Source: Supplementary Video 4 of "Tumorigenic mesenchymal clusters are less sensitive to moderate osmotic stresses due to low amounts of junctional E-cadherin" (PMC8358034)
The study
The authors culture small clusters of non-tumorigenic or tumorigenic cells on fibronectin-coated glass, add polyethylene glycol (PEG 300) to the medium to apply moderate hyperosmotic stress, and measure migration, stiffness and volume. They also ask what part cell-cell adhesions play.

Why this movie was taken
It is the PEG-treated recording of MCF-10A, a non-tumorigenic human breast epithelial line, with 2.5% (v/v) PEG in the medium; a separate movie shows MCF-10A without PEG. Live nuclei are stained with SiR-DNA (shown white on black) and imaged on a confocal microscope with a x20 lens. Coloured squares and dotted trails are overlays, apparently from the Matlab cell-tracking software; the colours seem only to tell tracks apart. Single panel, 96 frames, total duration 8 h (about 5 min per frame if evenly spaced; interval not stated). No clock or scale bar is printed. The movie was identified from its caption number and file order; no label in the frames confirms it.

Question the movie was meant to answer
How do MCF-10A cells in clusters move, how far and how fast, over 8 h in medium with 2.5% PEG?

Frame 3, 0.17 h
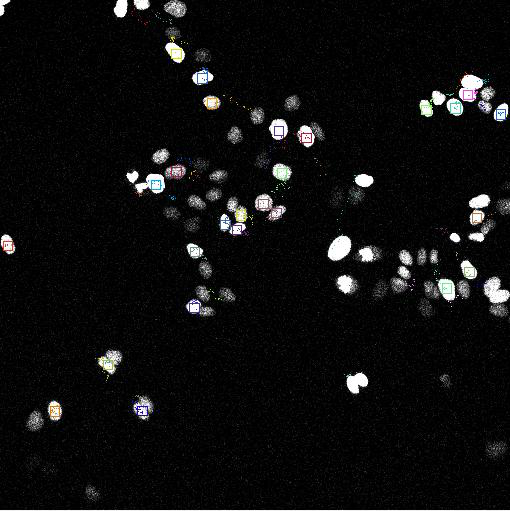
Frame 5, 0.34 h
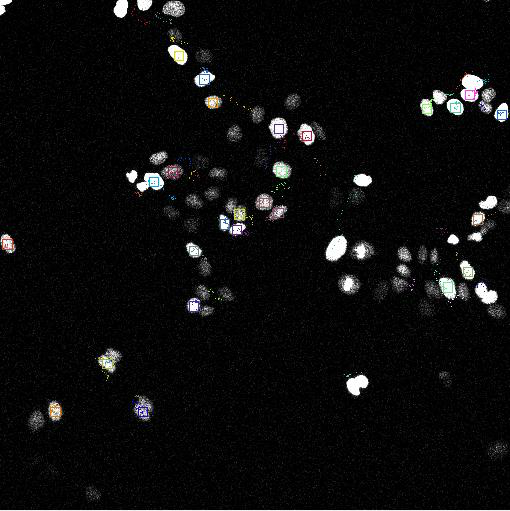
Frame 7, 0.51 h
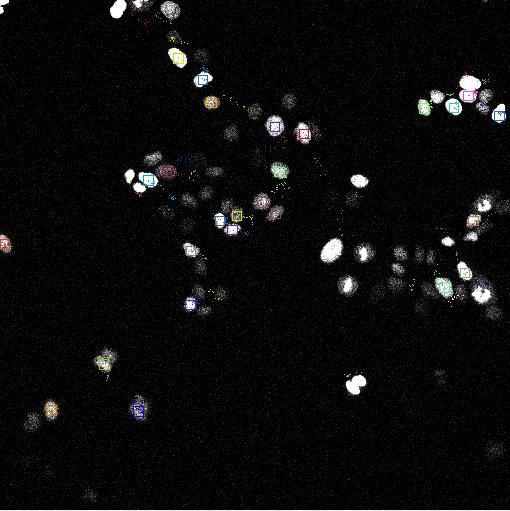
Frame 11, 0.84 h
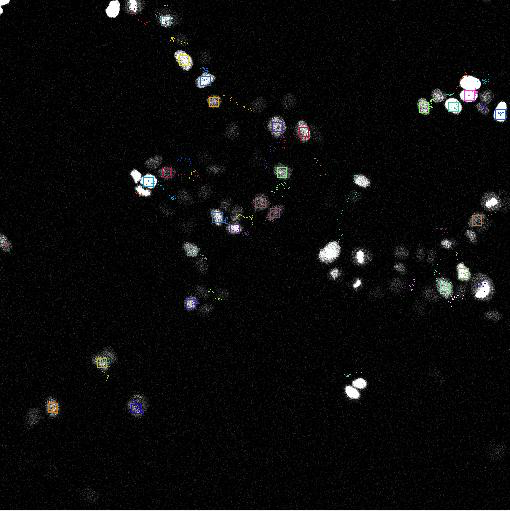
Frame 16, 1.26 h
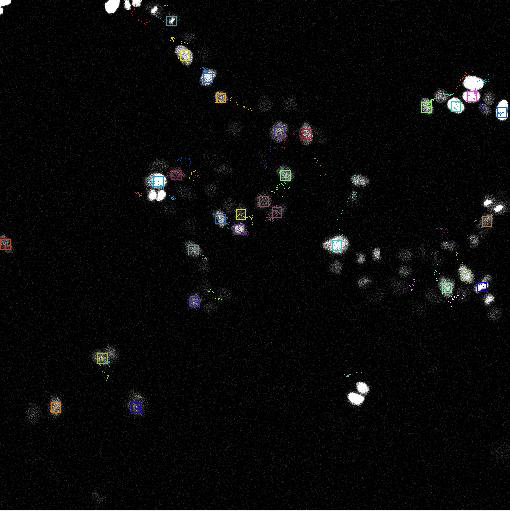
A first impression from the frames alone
Mitosis lengthens during the recording, yet every slow cell followed to a split still segregates. Seen: early divisions go from first haze to anaphase in about 25 to 50 min. Later intervals are about 1.2 h (lower-left pair), 1.3 h (left edge), 1.4 h (right cell of the right-hand group) and over 2 h (island's right half). The small cell beside the large nucleus takes about 50 min at a similar late time, so the delay is not uniform. Known: unattached or misaligned chromosomes keep the spindle checkpoint active. Inference: a slowly accumulating effect (dye plus light, prolonged crowding under PEG, or medium change) probably impairs alignment. The summary notes one slow late mitosis in the untreated movie, so PEG need not be the cause. A drift in mitotic timing within one migration assay matters because rounded cells do not crawl.

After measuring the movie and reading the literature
Later cell divisions are slower during filming
In three movies of dye-stained breast cells, 11 of 12 timed divisions that began in the first two hours took 45 minutes or less, while 10 of 11 that began later took 50 minutes or more and some went wrong; it also happens without osmotic stress, and the cause is untested.

First, what is missing: there is no dye-free or low-light control, no spindle or checkpoint marker, and my attempt at a fuller census returned no pictures. The cause is therefore untested.

When a cell enters mitosis its nuclear envelope opens, dye hazes the rounded cell, and a compact chromosome mass is pulled in two. I timed that interval by eye, supported by intensity traces in seven cells. In the main movie seven ordinary divisions entering in the first 1.8 h took 25-45 min; five entering after 3 h took 50 to about 140 min (rho 0.63, p=0.014). With every timing shifted against the claim the main movie alone loses significance (p=0.24).

Across three MCF-10A movies, 11 of 12 early entries took under 10 frames and 10 of 11 later ones took 10 or more. Permuting only within movies gives p=0.0013, and p=0.024 in the worst case. But duration does not rise with time inside either group (rho 0.03 and -0.04). What is seen is an early/late step, with the cut chosen after looking, not a demonstrated progressive lengthening.

The second half of the title is not supported. Four late cells taking over an hour did separate in two. An early-entering binucleate cell was also slow and gave three or more masses, and a late cell broke up into a lobed clump.

PEG is not needed: in the untreated movie three of four later divisions took 80-85 min, the other 20 min. EGTA plus PEG gave three early divisions of 35 min and two later ones of about 2 h ending in several pieces. Neither is significant alone. EGTA alone had no division I could time.

Light and dye damage is my best guess at about 45%. Light lengthens mitosis in RPE1, and SiR-DNA with light entangles chromosomes. Much speaks against a simple version: both dedicated SiR-DNA studies found mitotic length unchanged; the paper says PEG recordings follow 8 h of control imaging, yet their first divisions are fast; and brighter cells were, if anything, quicker. Cells caught in G2 at the start, compared with those exposed earlier in their cycle, would fit the step as well.

The text passages, supplement text, Fig. 1 and Fig. 5 report migration, viability and adhesion, not division timing. The finding is a small, cautionary new case of a known imaging hazard at most, not a result about osmotic stress. Timing many divisions with dye, light and time since medium change varied separately would settle it.

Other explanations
1. Cohort effect, about 25%: early dividers were already in late G2 when medium or exposure changed, late ones met it in S/G2. Fits the step and the lack of trend within groups. Overlaps with the best guess; no cell-cycle marker, so not separable.

2. Environmental drift or medium change (temperature, pH, evaporation), about 10%: same in both media; restarting with each recording would fit the fast starts. No records to test it.

3. PEG with slow onset, about 8% as main cause. Against: 80-85 min divisions without PEG (3 of 4 S3 cells entering after frame 24). A contribution is not excluded.

4. Sampling, scoring and unusual cells, about 12%: 23 hand-timed cells, ambiguous onsets, some very bright or multinucleate. Against: stratified p=0.0013, worst case 0.024. For: main-movie worst case p=0.24 and no complete census.

5. Late cells merely rounded before true entry: unlikely for the 3 traced slow late cells, where condensation and halo rise and persist to the split; possible at the left edge.

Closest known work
Nearest: PMC10620154 (opened). High 488-nm light prolongs RPE1 mitosis and delays alignment. Same: illumination with slow alignment. Differs: H2B-mNG, blue light, different light levels rather than time within a recording; no SiR-DNA or MCF-10A.

PMC10509460 (opened): SiR-DNA gives dose-, time- and light-dependent anaphase bridges and DNA damage in RPE-1, DLD-1, HeLa and U2OS; mitotic duration unchanged. Same dye; differs on duration.

PMC5962532 (opened): SiR-Hoechst causes DNA damage response and G2 delay over 18-19 h imaging; little effect on mitotic duration. Same dye and timescale; differs on duration.

PMC8718804 (opened): blue light lowers PC3 motility; mitotic delay not resolved statistically.

PMC12738901 PhotoFiTT (listing only): mitotic timing as a phototoxicity readout. No close match for PEG and mitotic duration.

Left as new: only an early/late difference in mitotic duration in SiR-DNA-stained MCF-10A, in a small hand-timed sample of unknown cause.

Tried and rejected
A gradual drift: no correlation within early or late groups. PEG as a necessary cause (S3). Truncation as the reason for short early times. A uniform delay (20- and 50-min late cells). Higher dye signal in slow cells: the trend is opposite (rho -0.70, p=0.08, n=7, confounded by fading).

S3 and S4 as one field: not supported (0.15-0.18 against null up to 0.17). S7 and S8 appear to share a field, but the best match joins the END of S8 (EGTA+PEG) to the START of S7 (EGTA), 0.33 against 0.17 for the stated order, and brightness is continuous there. This hints at reversed order or swapped labels; individual cells were not matched, so it is only a lead.

Could not be run: census of missed divisions (42 gave no pictures); other cell lines; dye/light controls.

